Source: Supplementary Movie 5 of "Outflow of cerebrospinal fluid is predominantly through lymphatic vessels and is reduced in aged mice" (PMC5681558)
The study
The authors infuse fluorescent tracers into the CSF of anaesthetised mice, follow by near-infrared imaging where the tracers go and when they reach the blood, and compare young and aged animals.

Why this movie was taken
It is the aged half of a young/aged pair (the young mouse is Movie 4). A female 18-month-old C57BL/6J-Tyrc-J albino mouse received 2.5 µL of 200 µM P40D680, a 40 kDa PEG near-infrared dye, into the right lateral ventricle of the brain. A region on the shaved left leg containing the saphenous blood vessels is then filmed noninvasively through the skin. Single greyscale panel, Cy5 filter set: brightness reports P40D680, plus tissue autofluorescence. A title card comes first. Filming starts 5 min after the infusion ended; one image per 15 s, with a printed clock (h:min:s) running to about 54.5 min, so add 5 min for time after infusion. 25x zoom, scale bar 500 µm.

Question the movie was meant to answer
Does tracer infused into the CSF become detectable in the leg blood vessels of an aged mouse, and if so when and how strongly?

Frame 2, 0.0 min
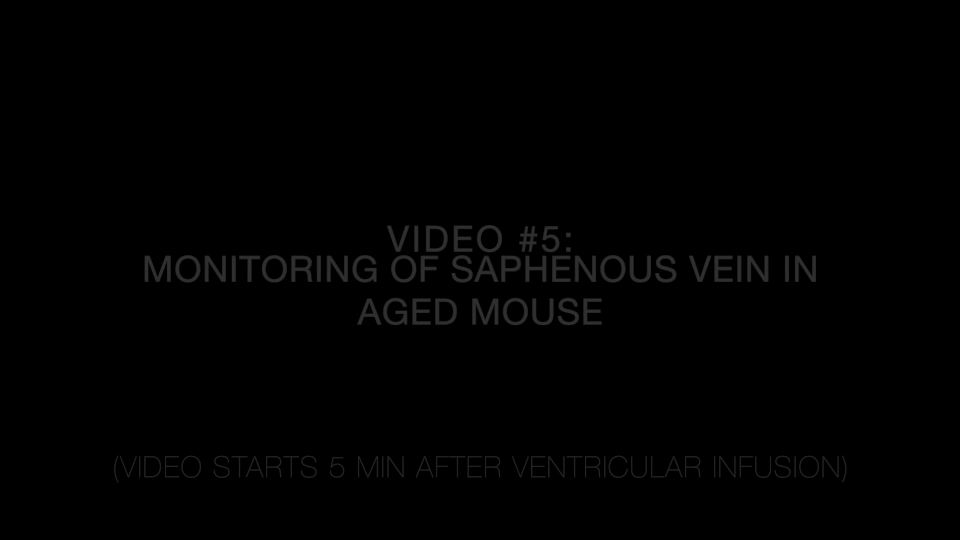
The system is the route that carries cerebrospinal fluid out of the brain and into the blood, sampled at a distant point, the saphenous vessels of the leg. The choroid plexus secretes CSF into the ventricles, and the fluid flows through them to the subarachnoid space around the brain and cord. How it leaves is debated: the candidates are arachnoid projections into the dural venous sinuses, and paths along cranial and spinal nerves into lymphatic vessels, which drain through lymph nodes to the great veins near the heart.

P40D680, a 40 kDa PEG dye, is too large to cross the blood–brain barrier readily, so it should travel with the fluid. Once in the venous blood, it would pass through the heart and reach the leg within seconds. The delay before the leg vessels brighten therefore mainly reports transport through CSF and its outflow paths, and their brightness reflects entry into plasma minus loss from it. In other work, CSF turnover and lymphatic pumping decline with age, so this 18-month-old mouse may deliver tracer late or weakly.

Only the title card is visible, so no tissue state can be read yet. It confirms that filming begins 5 min after ventricular infusion, when tracer has already had some time to spread.

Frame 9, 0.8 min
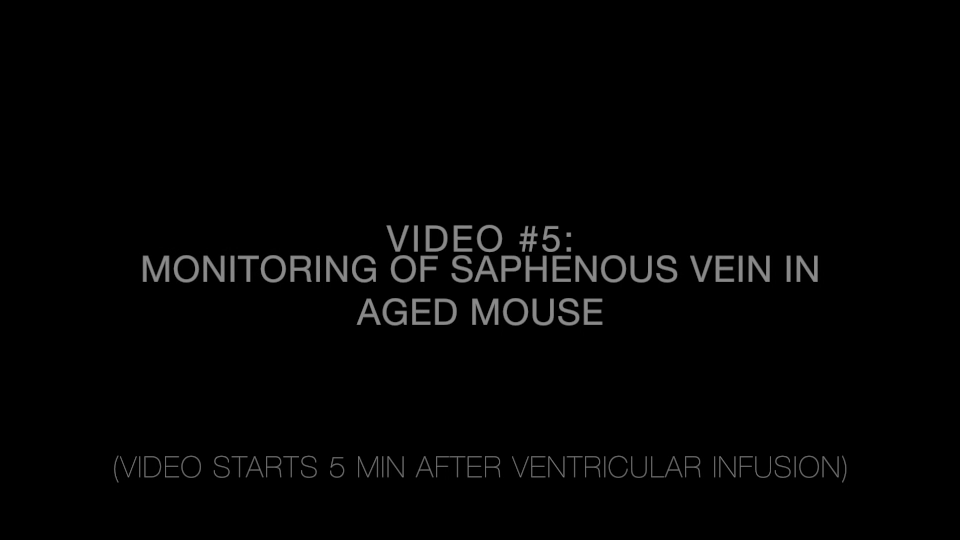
The leg is still not in view: only the title card fades in, so this interval carries no information about tracer in the saphenous vessels, and the minutes assigned to it are not physiological time. The printed clock, once it appears, will set the timing, with 5 min added for time since the infusion ended.

The first images of the leg will matter as a baseline. P40D680 has already had 5 min to move from the lateral ventricle toward the subarachnoid space and its exits, so any vessel signal at the start could be early tracer in plasma rather than background. Skin and muscle autofluorescence will also contribute, and blood absorbs light, so vessels without tracer would probably look no brighter than the tissue around them. A later rise confined to the vessels would be the evidence that tracer has reached the circulation.

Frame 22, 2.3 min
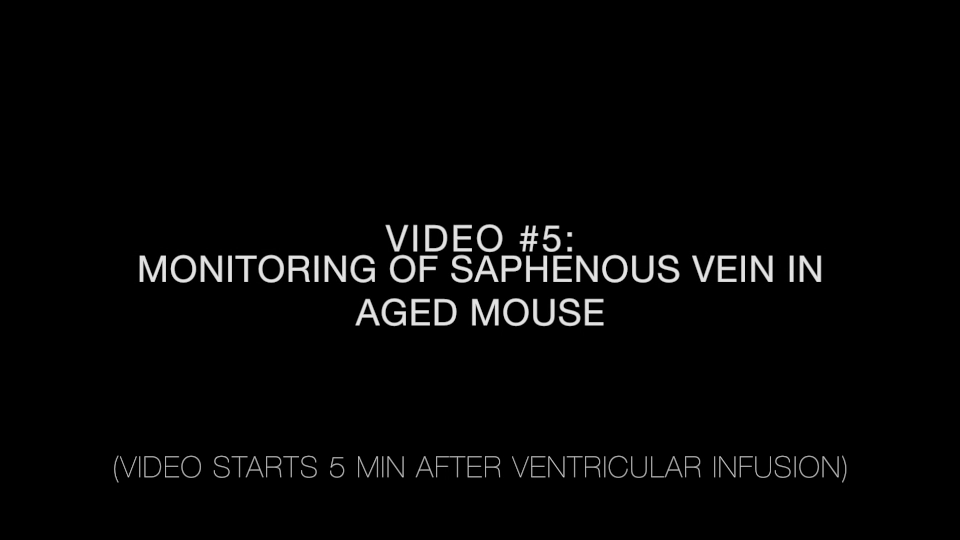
The mouse's leg has still not appeared: the title card only finishes fading in, so nothing here reports P40D680 in the saphenous vessels, and the interval says neither that tracer has arrived nor that it is absent.

The card names the saphenous vein, but the filmed region holds saphenous vessels in general, and the distinction matters little for timing. Tracer entering the great veins would pass through the heart and lungs and reach the leg first by the artery, then return through the vein after crossing the capillaries. In a mouse that circuit takes seconds, less than the 15 s between images, so artery and vein should brighten almost together. Any delay of minutes would therefore have to arise upstream, in the movement of CSF to its exits and, if the lymphatic route is used, in lymph transport to the veins.

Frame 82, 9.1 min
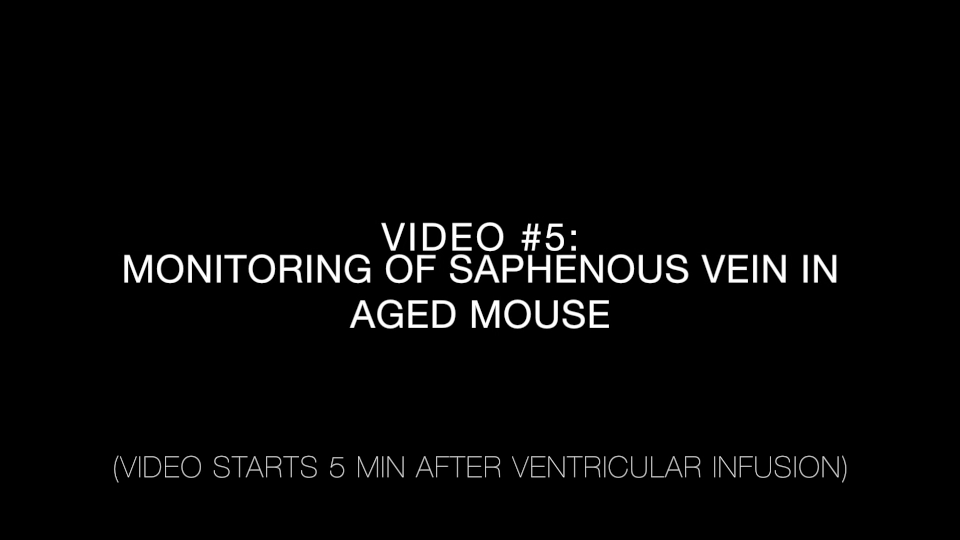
The saphenous vessels remain out of view behind the title card, so this interval still shows nothing about whether P40D680 has reached the aged mouse's blood. The nine labelled minutes should not be counted as a delay.

The dose helps set expectations. The infusion delivered 0.5 nmol of dye, and an adult mouse holds roughly 1 mL of plasma, so even complete outflow would give only about 0.5 µM in blood, some 400-fold below the infused solution. A partial or slow outflow could therefore be hard to separate from skin autofluorescence. In other work, PEG of this size is filtered slowly by the kidney and stays in blood for hours. If that holds here, vessel brightness should behave largely as a running total of tracer delivered from the CSF: its slope would report outflow rate, and a flat trace from the start would suggest little delivery rather than rapid clearance.

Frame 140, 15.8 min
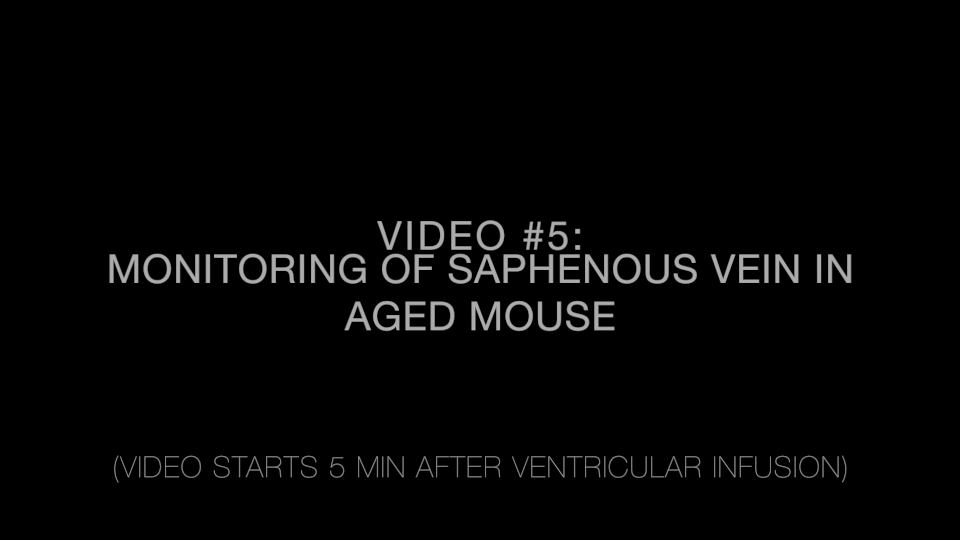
The aged mouse's saphenous vessels are still unseen: the title card only holds and then begins to fade out, so P40D680 in blood remains unmeasured and these labelled minutes are not a lag in outflow.

When the leg appears, the shape of any rise will matter as well as its start. Tracer crossing directly into the dural venous sinuses would probably reach plasma soon after it spread over the brain surface. Tracer leaving along nerves into lymphatics must also fill the collecting vessels and pass through lymph nodes, which would probably add a lag before a steady climb. A lag alone could not prove the lymphatic route, because slow mixing from the ventricle to the subarachnoid space would look the same in the leg. Anaesthesia can also alter CSF flow and lymphatic pumping, so a late or weak signal should be judged against the anaesthetised young mouse before it is attributed to age.

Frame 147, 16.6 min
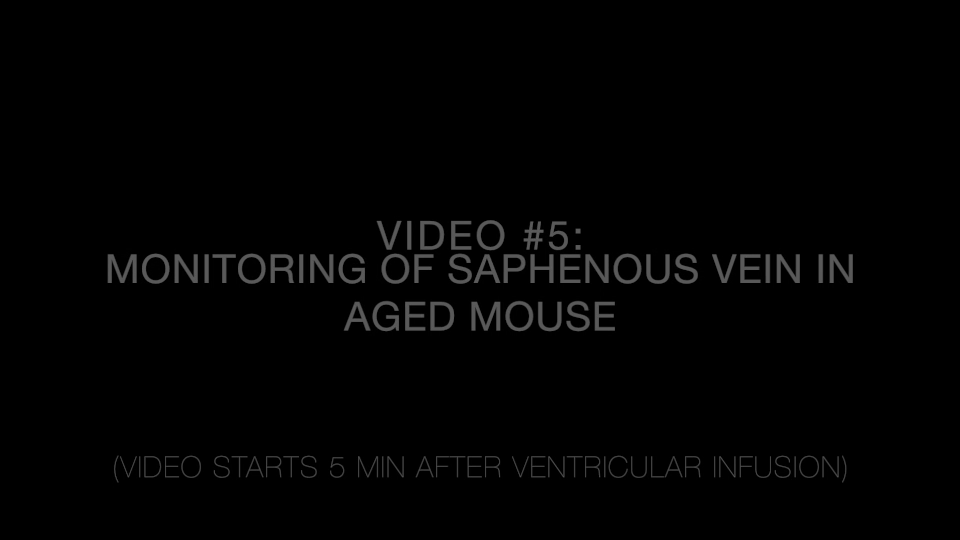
The aged mouse's saphenous vessels are still not on view; the title card is only fading out, and the dimming belongs to the lettering, so it says nothing about P40D680 leaving or entering the blood.

One further point will help in reading the leg. Plasma carries the dye through skin and muscle capillaries as well as the saphenous vessels, so tracer in blood should raise the surrounding tissue slightly while the larger vessels, holding more blood per area, stand out from it. A 40 kDa PEG chain is bulky in water and probably leaks only slowly across the continuous capillaries of skin and muscle, so over an hour the vessels should keep much of their contrast. A uniform brightening without vessel contrast would fit drift in illumination or autofluorescence better than CSF tracer delivered to plasma.

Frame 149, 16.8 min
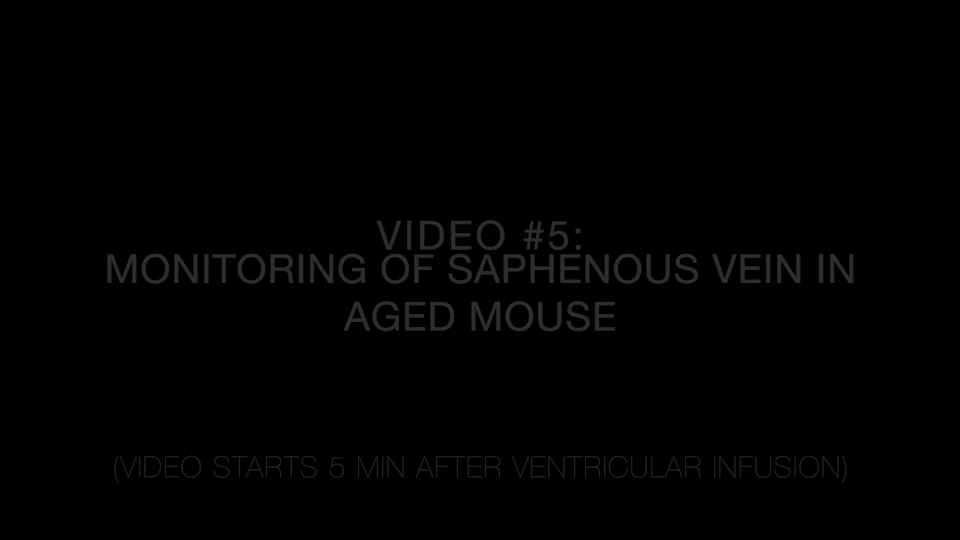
The aged mouse's leg has still not come into view; the title card is almost gone, so the saphenous vessels and any P40D680 in them remain unobserved, and this interval gives no evidence about CSF outflow.

An earlier note needs one refinement: a flat trace would suggest little delivery only if the vessels also stay close to the surrounding tissue in brightness. Vessels that are already bright and then hold steady could instead mean that tracer entered the blood before filming began and that later entry roughly matches loss.

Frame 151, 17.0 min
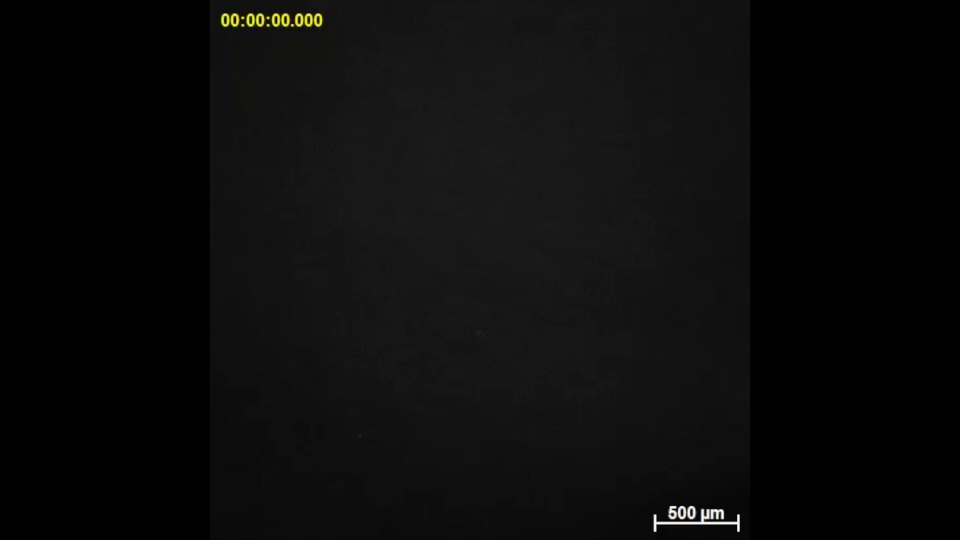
At the first image of the leg, the aged mouse's blood carries too little P40D680 to make the saphenous vessels stand out brightly. The printed clock reads zero, 5 min after the infusion ended, and the skin and muscle give only a faint, nearly even glow with no vessel outline. This first image is coarsely compressed and could hide a very faint vessel, so it excludes bright vessels rather than any tracer at all. The glow is probably mostly autofluorescence, though a trace of dye in capillaries cannot be excluded.

This argues against the case raised earlier, of vessels already bright from early delivery. Most of the dye is therefore probably still in the ventricles and subarachnoid space, in tissue along the exit paths, or in lymphatics that have not yet emptied into the veins. The lack of contrast does not choose between venous and lymphatic exits, and it is not yet evidence of an ageing effect, since a young mouse could look the same this early. It does provide a baseline without visible vessels, against which a later rise confined to vessels can be judged.

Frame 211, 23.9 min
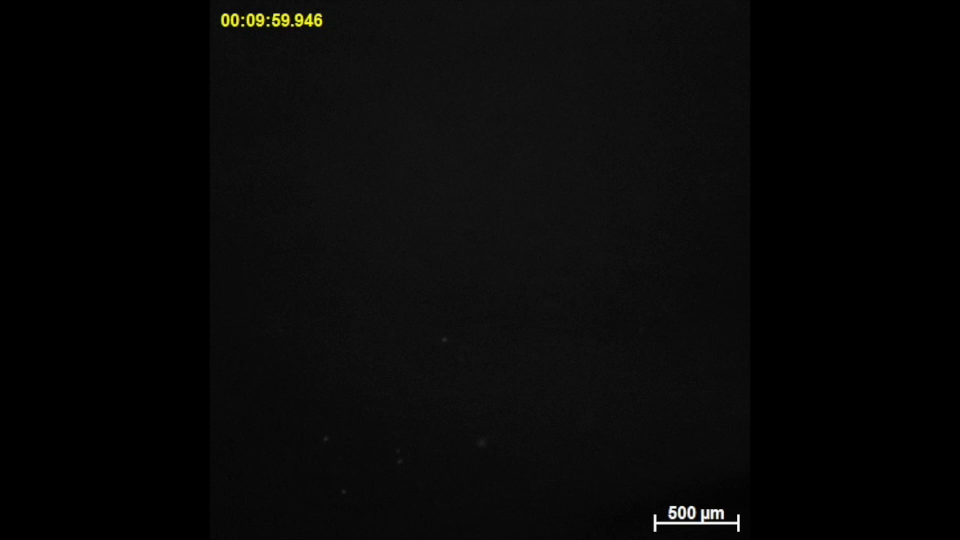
Fifteen minutes after the infusion ended, the aged mouse still has too little P40D680 in its blood to detect in the leg. Over the ten minutes on the printed clock, no saphenous vessel emerges from the surrounding tissue. The glow of skin and muscle loses about 30% of its displayed brightness, fastest at the start, instead of rising, so capillary plasma is not visibly gaining dye either. The fading probably reflects bleaching of autofluorescence. Legs of other mice filmed in the same way also fade over this period, so it is not particular to this aged animal. A fall this large could hide a small, diffuse gain in tracer, but it should not hide vessels brightening relative to the tissue beside them. The few points of light keep their spacing as the leg shifts slowly, so they are fixed to the skin and are not dye carried in blood.

Because blood circulates in seconds, the holdup must lie upstream. Slow spread from ventricle to subarachnoid space, slow exit, or lymph still in transit to the veins would all fit. The continued absence makes rapid, substantial delivery into the venous sinuses less likely in this animal, but a small direct leak diluted in plasma could go unseen.

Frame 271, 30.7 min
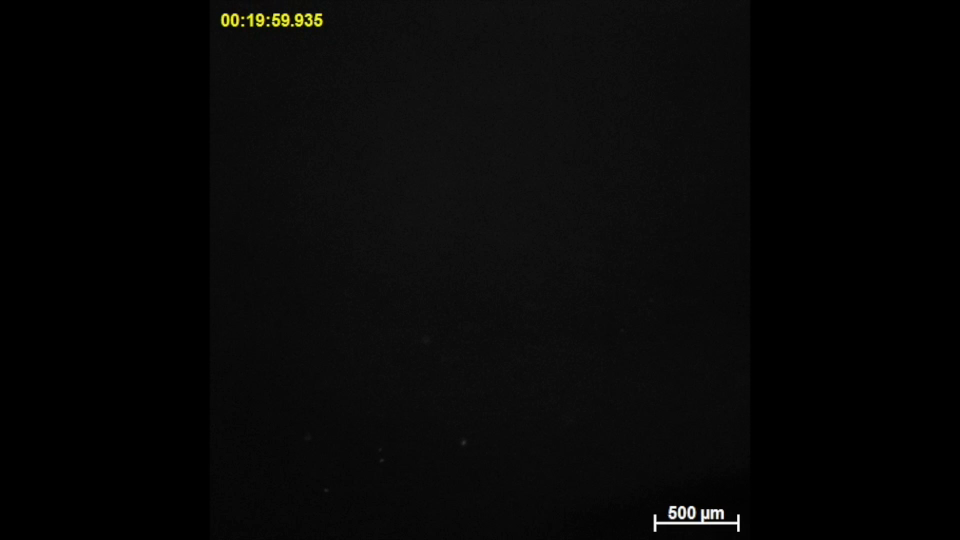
Twenty-five minutes after the infusion ended, the aged mouse still has too little P40D680 in its blood for the saphenous vessels to show. No vessel outline appears, and the glow of skin and muscle stays level or dims slightly, so there is no sign of plasma gaining dye. Some fixed specks blur while another sharpens as they drift together, so the skin is probably settling through focus. That would hardly hide a vessel, which is much wider than the specks.

CSF turnover makes such a delay plausible. In other work, a mouse holds about 40 µL of CSF and makes roughly 0.3 µL per minute, less under some anaesthetics and with age. Bulk flow over 25 minutes would then replace a fifth of the volume at most, and dye starting in a lateral ventricle must first reach the exits. Slow CSF flow and weak lymphatic transport therefore both remain possible, and the leg cannot separate them.

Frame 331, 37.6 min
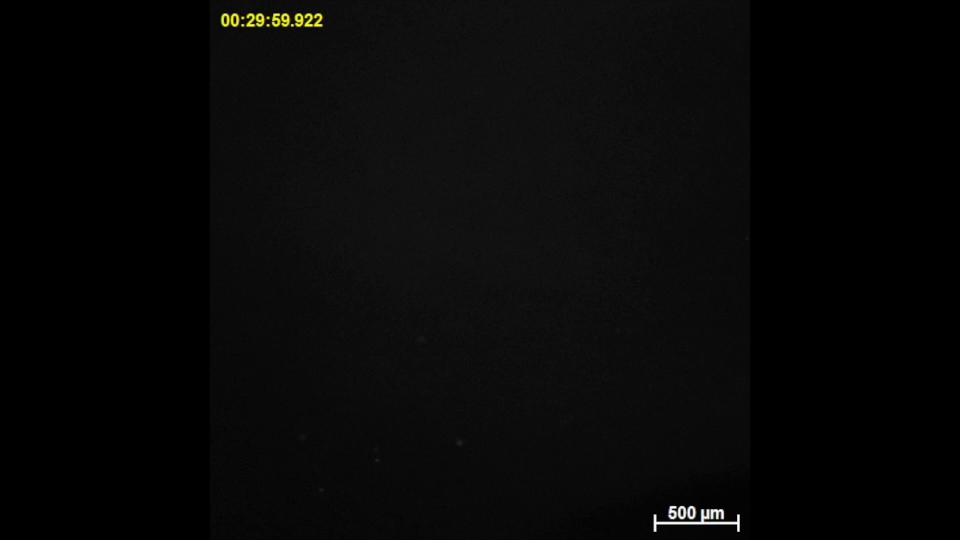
P40D680 is just beginning to show in the aged mouse's blood as this interval ends, 35 min after infusion. The glow of skin and muscle stops fading at about 22 min on the printed clock. From about 23 min, a band along the course of the saphenous vessels brightens relative to the tissue beside it, which stays nearly level. The band has a very faint outline at 25 to 28 min and is only just discernible in a single image at 30 min, with its two vessels not yet clearly separate. A rise confined to this band fits dye in plasma better than a drift in illumination, which would lift the whole field.

If the dye were well mixed in CSF and left at the turnover rate quoted earlier, about a quarter of it would be out by now, giving roughly 0.1 µM in plasma. The real concentration is unknown, since brightness is not calibrated and some dye may have leaked back along the needle track. Most of the dye is probably still in CSF, adjoining tissue or lymph upstream. The first measurable gain, about 28 min after infusion, marks when plasma dye rose above the tissue glow, and smaller amounts may have entered sooner. One animal cannot establish an ageing effect.

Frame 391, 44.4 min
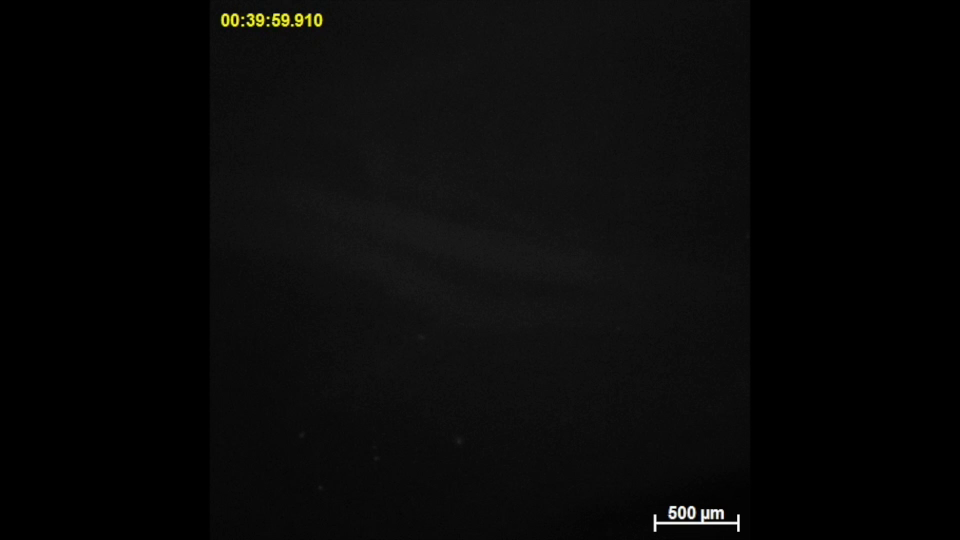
P40D680 is now plainly accumulating in the aged mouse's blood. Over 30 to 40 min on the printed clock, the faint saphenous band resolves into two roughly parallel vessels, probably the artery and vein, although paired veins are possible. They can be told apart from about 32 to 33 min, and their contrast with the tissue grows about fourfold by 40 min, or 45 min after the infusion ended. A curved branch beside them is also just beginning to show.

Both vessels brighten along their visible length with no advancing front, as expected for dye already mixed into circulating plasma. Surrounding skin and muscle rise too, by roughly 30% as much as the vessels, which fits capillary plasma and light scattered from the vessels. The fixed specks show no matching gain, so drift in illumination or focus is unlikely to explain the rise.

The steepening climb suggests that outflow from CSF is adding dye faster than blood loses it. A lag followed by a rise fits lymphatic transport, but slow mixing within CSF remains possible. Complete failure of the infusion is ruled out; partial leakage of the dose is not.

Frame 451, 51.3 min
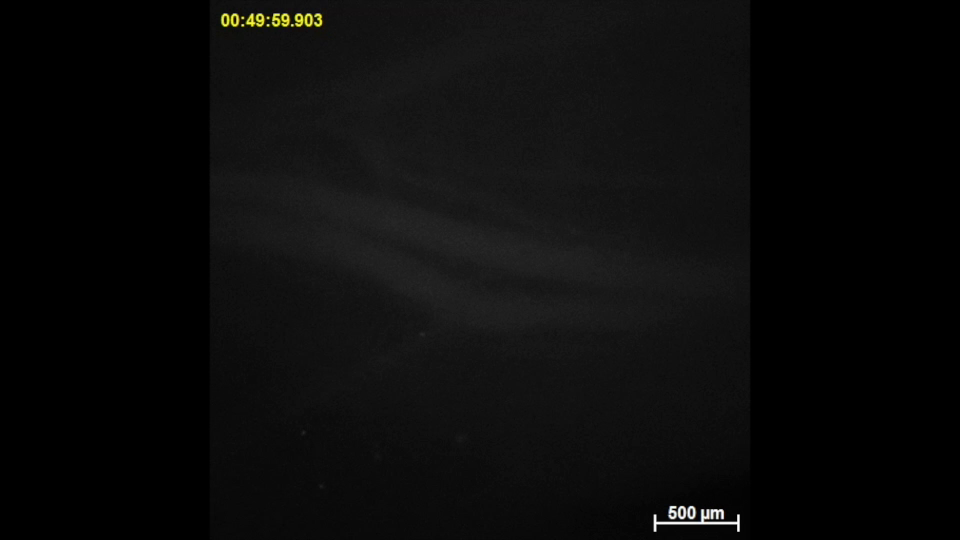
CSF outflow keeps delivering P40D680 to the aged mouse's blood faster than it is lost: between 45 and 55 min after infusion, both saphenous vessels brighten progressively, their contrast with the tissue slightly more than doubles, and there is no plateau. Their outlines now extend across most of the field. The strip of tissue between them stays darker than the vessels but also brightens, by about half as much, and tissue farther away gains a steady 30% or so of the vessel gain. That near-constant share fits capillary plasma and scattered light better than dye progressively leaking out, although slow leakage of a 40 kDa PEG could be missed.

Fainter branches also emerge beside the main pair, visible from about 42 min on the clock and clear by 45 min: a curved one, a broad oblique one farther away, and a narrow oblique one on the opposite side. They share the same circulating plasma but hold less blood per area or lie deeper, so they probably cross the detection limit later rather than receive dye later. By the same logic, the onset in the main vessels marks when plasma dye became detectable, not when it first entered.

The sustained rise fits gradual delivery through lymphatics, but slow release from CSF directly into veins could give the same curve. Whether the vessels are dimmer than in youth needs the young mouse at matched exposure.

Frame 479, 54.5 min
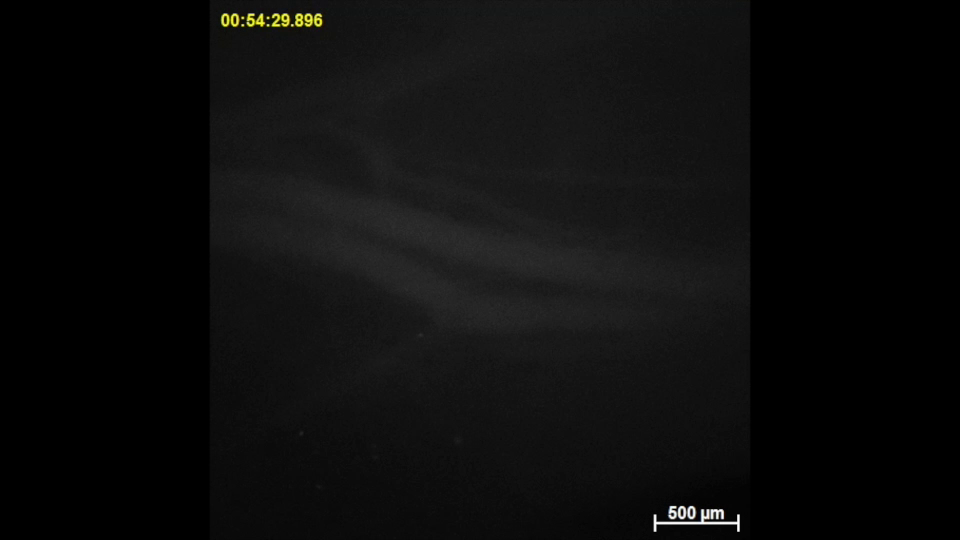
P40D680 is still accumulating in the aged mouse's blood when filming ends, 59.5 min after infusion, at a rate at least as high as before. Over the last 4.5 min the contrast of the two saphenous vessels with the tissue grows by nearly a third, and their branches become easier to trace. On one side lie a curved branch that joins the main pair, a thin straight one and, farther away, a broad oblique vessel; on the other, a narrow oblique branch meets the pair. All share the same plasma, so this fits a continuing rise in dye concentration better than new vessels being reached. The tissue between and around them stays darker but is brightening too, so leakage cannot be excluded, although capillary plasma and scattered light would suffice.

For this animal the answer is yes, but faintly: the vessels become measurable about 28 min after infusion, are readily seen at about 37 min, and show no plateau. Delivery therefore still outpaces loss, and the peak was not captured. A lag followed by a steepening climb fits lymphatic outflow and argues against rapid, substantial entry into venous sinuses, but the leg alone cannot identify the route. Attributing the timing or strength to age requires the matched young mouse and replicates.

